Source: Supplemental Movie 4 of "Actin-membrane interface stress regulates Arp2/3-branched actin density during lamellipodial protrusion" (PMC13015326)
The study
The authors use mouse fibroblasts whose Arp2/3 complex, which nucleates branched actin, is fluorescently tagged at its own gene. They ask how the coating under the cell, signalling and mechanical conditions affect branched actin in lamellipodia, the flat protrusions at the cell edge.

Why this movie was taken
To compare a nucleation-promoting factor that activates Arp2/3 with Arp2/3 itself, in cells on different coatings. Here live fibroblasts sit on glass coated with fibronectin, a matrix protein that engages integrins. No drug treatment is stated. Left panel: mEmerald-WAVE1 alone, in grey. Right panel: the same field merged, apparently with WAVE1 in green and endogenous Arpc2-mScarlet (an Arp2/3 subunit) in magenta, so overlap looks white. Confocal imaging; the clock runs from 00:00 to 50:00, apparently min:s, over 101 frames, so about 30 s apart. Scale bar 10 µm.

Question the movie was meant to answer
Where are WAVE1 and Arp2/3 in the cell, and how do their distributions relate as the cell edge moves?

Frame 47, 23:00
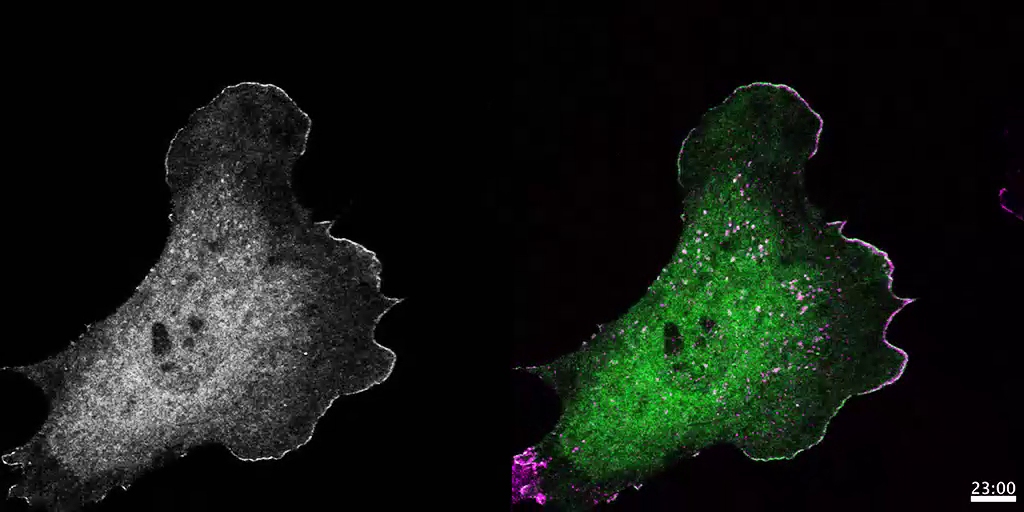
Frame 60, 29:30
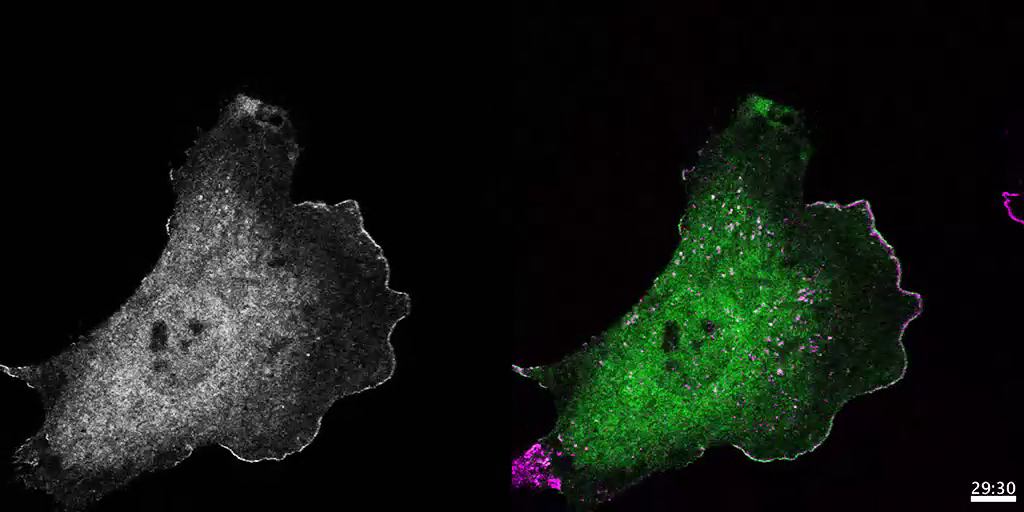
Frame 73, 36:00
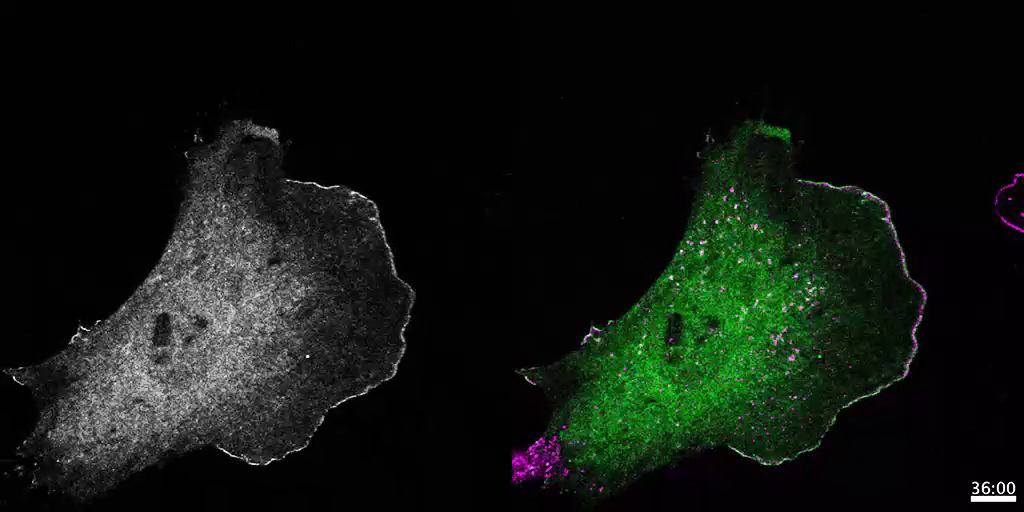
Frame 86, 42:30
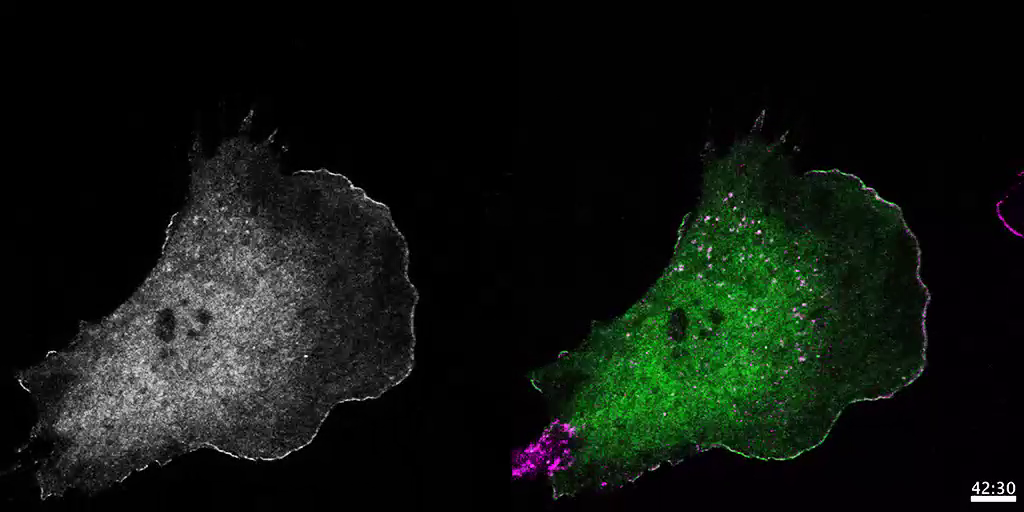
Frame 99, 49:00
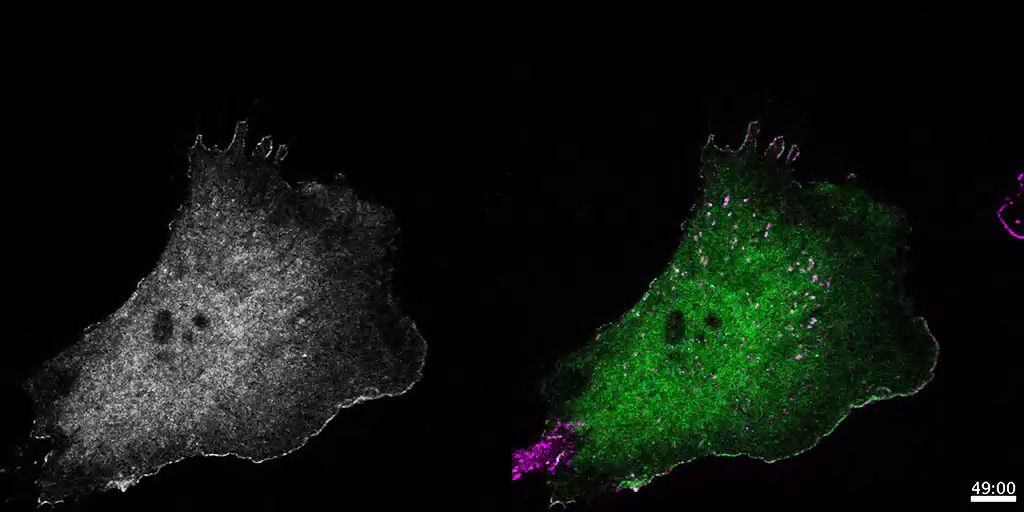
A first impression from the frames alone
A nearly stationary edge keeps a sharp WAVE1 line for tens of minutes with little Arpc2. Seen: the lower margin holds a crisp, continuous WAVE1 line for most of the movie with little net advance. From about 23:00 its merged line is WAVE1-dominated, while the right front in the same frames is visibly richer in Arpc2. Known: WAVE complex recruitment and activation are separable steps, and Arp2/3 activation also needs actin filaments and available Arp2/3. Inference: WAVE1 may be docked but weakly active here, or branches may be made and lost quickly, giving a 'primed' edge. Bleaching alone should not create a difference between two edges of one cell in the same frame, although local exchange and focus could.

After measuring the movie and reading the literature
Still cell edge keeps activator, carries less Arp2/3
In one crawling fibroblast, an edge that hardly moved for 27 minutes kept a normal line of the activator WAVE1 but about half as much Arp2/3 per WAVE1 as the advancing front, although more than half of that gap is also found just inside the edge and the drift to green over time is mostly photobleaching.

First the limits. This is one cell: no second two-colour fibronectin movie exists in the set, and the one other WAVE1 movie, on poly-L-lysine, shows no ratio-speed relation (short, noisy outline). FRAP, an activity sensor and an F-actin label, which a 'primed edge' needs, are absent. The local-background and matched-speed tests came out partly against the reading.

What is seen: from 23:00 to 50:00 the lower margin moved about 0.7 um net while the right front advanced 5.4 um, yet it kept a narrow WAVE1 line along a median 88% of its length. WAVE1 was about as bright as at the front; Arpc2 was not. Arpc2/WAVE1 ran from 0.82 down to 0.60 at the lower margin and 1.46 down to 1.08 at the right front, a 1.8-fold gap in 55 of 55 frames, unchanged by window width. An Arpc2 line remains, so 'little' overstates it.

Three corrections. The turn to green near 23:00 is mostly bleaching: the lower-edge ratio fell to 0.48x over the movie, the interior ratio to 0.53x, and the gap was already there by frames 21-30. Second, the zone 1-1.7 um inside the edge has the same deficit; dividing it out leaves 1.25-fold in 45 of 55 frames. That zone may hold real network, so the effect lies between 1.25 and 1.8. Third, the lower margin is poorer in Arpc2 than other slow edges of the same cell, and a stalled upper-right edge kept a high ratio: being slow is not sufficient.

Around the perimeter the raw ratio rises with speed over the preceding five minutes (block rho 0.74; 0.79 without the lower margin). After interior correction this weakens to rho 0.24 and becomes a drop at retracting edges, with slow edges elsewhere no lower than fast ones. Arpc2 follows speed more than WAVE1 does here (0.57 vs 0.35), and also in 2 of 2 Arpc2-only fibronectin movies.

My reading is that protrusion state and a regional offset both contribute. Cause is untested: weak activation, quick branch loss and background cannot be separated.

The source says WAVE1 and Arp2/3 have similar localization and dynamics. Its Fig. 2A kymograph, from another lobe, shows WAVE1 outlasting Arpc2 on retraction, unremarked in the passages read. WAVE membrane patterns without actin, restraint of Arp2/3 at WAVE-bearing edges and Arp3-protrusion coupling are in print. What is left is a modest local measurement in one cell.

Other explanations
1) Regional offset only (thickness, out-of-focus WAVE1 near the cell body, autofluorescence): for, interior ratio lower by 0.46 log2 in 55/55 frames and a deficit at matched speed; against, the double ratio keeps 0.32 log2 in 45/55, and farther inside (9-20 px offset) backgrounds were alike in frames 47-60 (lower 18/39, right 16/33) while edges differed. Interior signal may itself contain branched network, so the correction may overcorrect. Probability it is nearly all: 0.35. 2) Bleaching: explains the drift to green, not a same-frame gap unless Arp2/3 were retained for tens of minutes. 0.05 for the gap. 3) Focus, colour shift or orientation: against, the lower WAVE1 line is the narrowest (FWHM 0.32 um) and the horizontal top edge has a high ratio when advancing, 0 px shift; axial colour shift untested. 0.05. 4) Display clipping, gamma and chroma subsampling: window width does not matter, but a nonlinear display of the merge cannot be excluded. 0.1. 5) mEmerald-WAVE1 is an added copy, so its amount need not equal native WAVE complex; untested.

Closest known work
Nearest: PMC8185649 (opened, passages): WAVE complex keeps a membrane pattern without actin polymer and has roles beyond Arp2/3 activation; same separability, but neutrophil-like cells and inhibitor, not a slow fibroblast edge. What is left as new is only the local measurement: less Arpc2 per WAVE1 at one untreated, non-advancing edge, in one cell. PMC13015326 (opened, source): Arp2/3 density follows spreading; no WAVE1 ratio. PMC8478917 (opened, passages): NHSL1 co-localises with Scar/WAVE at the very edge and lowers Arp2/3 activity; knockout and FRET, no edge-speed ratio. PMC5923236 (opened, passages): Arp3 edge intensity rises around protrusion onset; no WAVE measured. PMC11974892 (opened, passages): WAVE1 in lamellipodial assembly; no stationary edge in the passages. PMC10272187 (abstract only): a WAVE shell complex lacking WAVE, so it cannot directly explain a WAVE1 line.

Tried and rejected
A first line-integral measure with far interior background was unstable beside the cell body (block rho with speed 0.13, p=0.15; right>lower still 0.51 log2, 51/55) and was replaced by a window centred on the WAVE1 peak. Run: bleaching, registration, window width, orientation, local background, matched speed. Came out against the reading: local background and matched speed, Movie 3. Not possible here: FRAP, activity sensor, F-actin, fluorophore swap, second two-colour fibronectin cell. The rear corner beside the neighbouring cell was excluded. Top-lobe green patches in frames 56-72 were not used as a docked line.

